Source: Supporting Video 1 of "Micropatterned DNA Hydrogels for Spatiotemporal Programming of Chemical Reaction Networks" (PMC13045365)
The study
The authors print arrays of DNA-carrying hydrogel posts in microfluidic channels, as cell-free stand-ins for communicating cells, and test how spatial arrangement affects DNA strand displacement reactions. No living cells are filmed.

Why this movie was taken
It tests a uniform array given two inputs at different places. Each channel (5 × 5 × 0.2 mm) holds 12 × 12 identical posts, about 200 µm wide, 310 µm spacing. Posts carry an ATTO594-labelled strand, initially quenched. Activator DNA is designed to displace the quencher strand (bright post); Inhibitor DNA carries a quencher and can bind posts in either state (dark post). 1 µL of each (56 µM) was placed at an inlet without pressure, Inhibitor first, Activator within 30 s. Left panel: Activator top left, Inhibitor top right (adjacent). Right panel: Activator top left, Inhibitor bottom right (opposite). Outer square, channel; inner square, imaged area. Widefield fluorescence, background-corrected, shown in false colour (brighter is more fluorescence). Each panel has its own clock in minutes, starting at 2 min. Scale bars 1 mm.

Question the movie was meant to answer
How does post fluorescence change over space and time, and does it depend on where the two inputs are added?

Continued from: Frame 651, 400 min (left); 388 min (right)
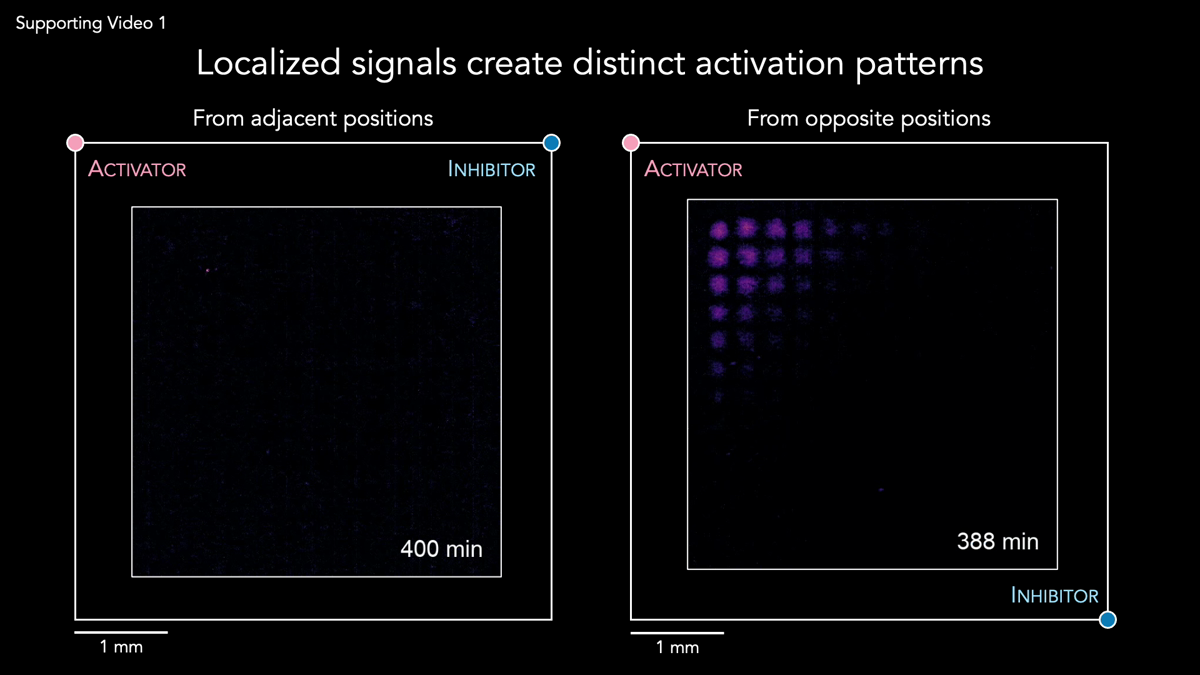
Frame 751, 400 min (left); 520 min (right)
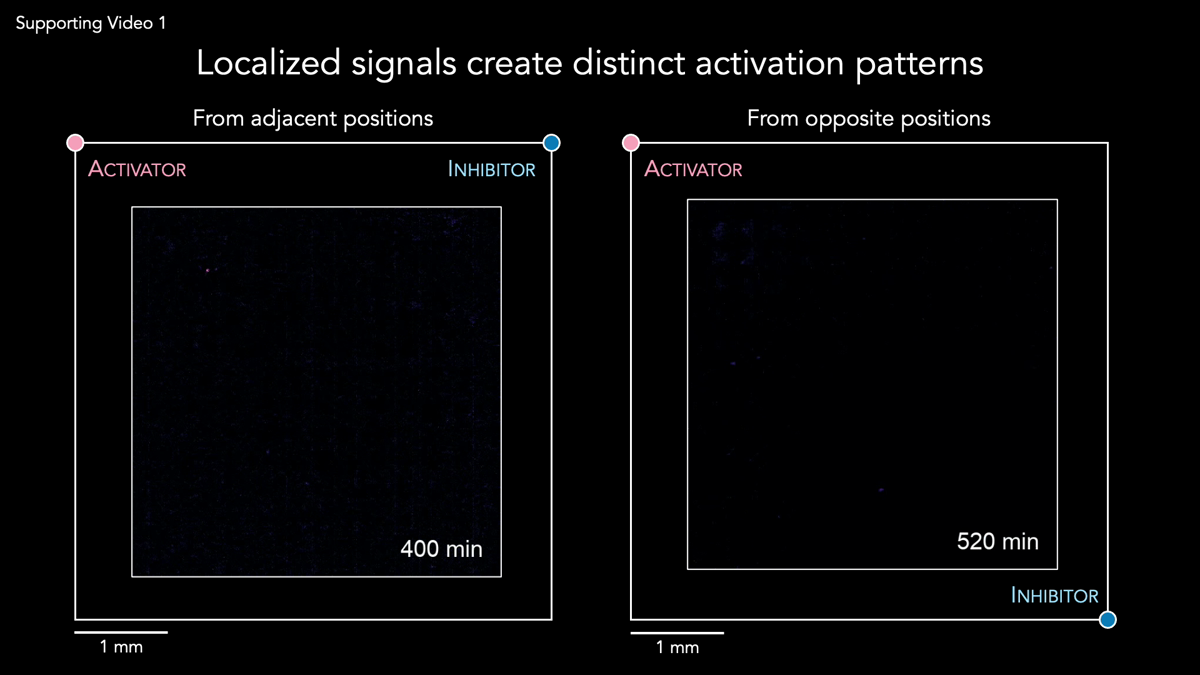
With opposite inputs, Inhibitor completes its takeover, and the last activated posts fade almost to background in the corner where activation began. Between 388 and 520 min the domain still shrinks from its far side: by 454 min it is mainly the first three or four rows and columns, and by 520 min only traces remain in a few posts beside the Activator corner. Nothing relights.

The surviving core posts, already at about half their plateau at 388 min, fall to about a quarter by 454 min and to a few percent by 520 min, still in order of distance from Inhibitor. Their whole course is a plateau of about three and a half hours followed by a decline that steepens after about five. Steady bleaching would have dimmed them throughout, so late arrival of Inhibitor fits better. With most other posts probably already occupied, more Inhibitor may reach this closed corner and build up there.

Both layouts therefore end nearly dark, but by different routes: a travelling pulse, extinct by about 358 min with adjacent inputs, and a domain that expands and then retreats to its source, with traces still present at 520 min with opposite inputs. Input placement appears to set where and how long posts stay activated, not the final state.

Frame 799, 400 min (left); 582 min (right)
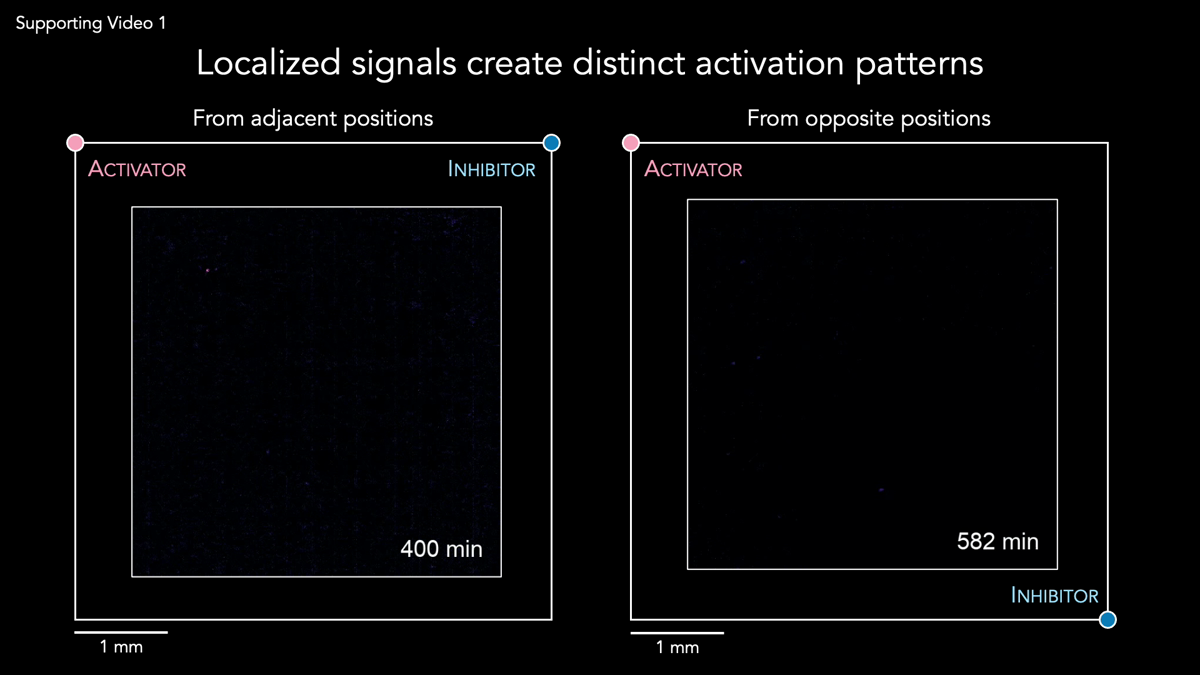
With opposite inputs, the activated domain now goes extinct, and Inhibitor's takeover looks complete. The few posts still faintly lit beside the Activator corner at 520 min disappear in order, with the corner post, farthest from Inhibitor, the last one recognisable at about 540 min. It is lost in background by 572 min, and no post relights by 582 min. The same rule of distance from Inhibitor therefore holds down to the final post.

Judged by loss into background, extinction falls between 540 and 572 min here and at about 358 min in the adjacent array, so activation lasted about three hours longer with the inputs apart.

Inhibitor was probably plentiful enough to quench nearly every activated strand, and its binding to either post state makes darkness the shared endpoint. Darkness cannot show whether every strand carries Inhibitor, and bleaching may have helped erase these last traces.

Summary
The hydrogel posts act as stationary receivers for two diffusing DNA messages. Activator frees anchored ATTO594 from its quencher, and Inhibitor appears to quench it again, apparently for good, since no silenced post visibly relit.

With adjacent inputs, Activator lit a corner wedge by 2 min and recruited posts down its edge, while Inhibitor silenced posts along the shared edge from the first 10 to 24 min. The activated domain became a travelling pulse. It covered at most about a quarter of the array, near 70 min, then shrank to a few faint posts at 292 min and was extinct by about 358 min.

With opposite inputs, Activator lined two edges by 2 min, probably carried by loading flow, then converted posts layer by layer at a slowing pace. It had lit about half the array by 58 min and about two thirds at its maximum, near 110 to 120 min. Inhibitor was already dimming posts at the far end of the longer arm by then, and from 148 min the whole border retreated toward the Activator corner. The core held its level until about 210 min, fell to about half by 388 min, and its last post disappeared between 540 and 572 min.

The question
Post fluorescence rises and then falls in an ordered way in both layouts, but its pattern and duration differ. Adjacent inputs gave a pulse displaced along the Activator edge (left clock 40, 86, 160 and 292 min). Opposite inputs gave a larger domain that expanded from the Activator corner and eroded back to it (right clock 58, 238, 388 and 520 min), lasting about three hours longer. Both ended dark (400 and 582 min).

The movie shows this difference clearly but answers only partly whether placement alone causes it: each layout appears once, and Activator was already distributed differently at 2 min. Inhibitor is seen only through lost fluorescence, without single-input controls. With opposite inputs, bleaching looks slight, because core posts kept their fluorescence from about 28 to 208 min, but no separate control shows this.

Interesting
First, activation advanced as a narrow front with half-lit posts, whereas silencing spread over several layers (58 versus 238 min). Inhibitor may bind activated strands more slowly than Activator is captured, or arrive more diluted. The contrast is clear, the cause uncertain. Kinetics on single posts at matched concentrations would separate these.

Second, the opposite-input array lost its uneven loading pattern: its long-arm advantage had gone by 238 min, and the border was nearly straight by 312 min. Silencing also started at the end of that longer arm, while the shorter arm was still gaining posts until about 148 min. Inhibitor's spread may erase early differences. I am moderately confident; replicates with deliberately varied loading, tracked by an inert dye, would test it.

Third, core posts near Activator held a plateau for about three and a half hours, then declined faster and faster: about a fifth lost by 312 min, half by 388 min and nearly all by 520 min. Outer posts may act as a sink, shielding the core until their binding sites fill. This is plausible but unproven, since diffusion distance alone also delays Inhibitor. Separately labelled Inhibitor, arrays with intervening posts removed, and an Activator-only bleaching control would test it.

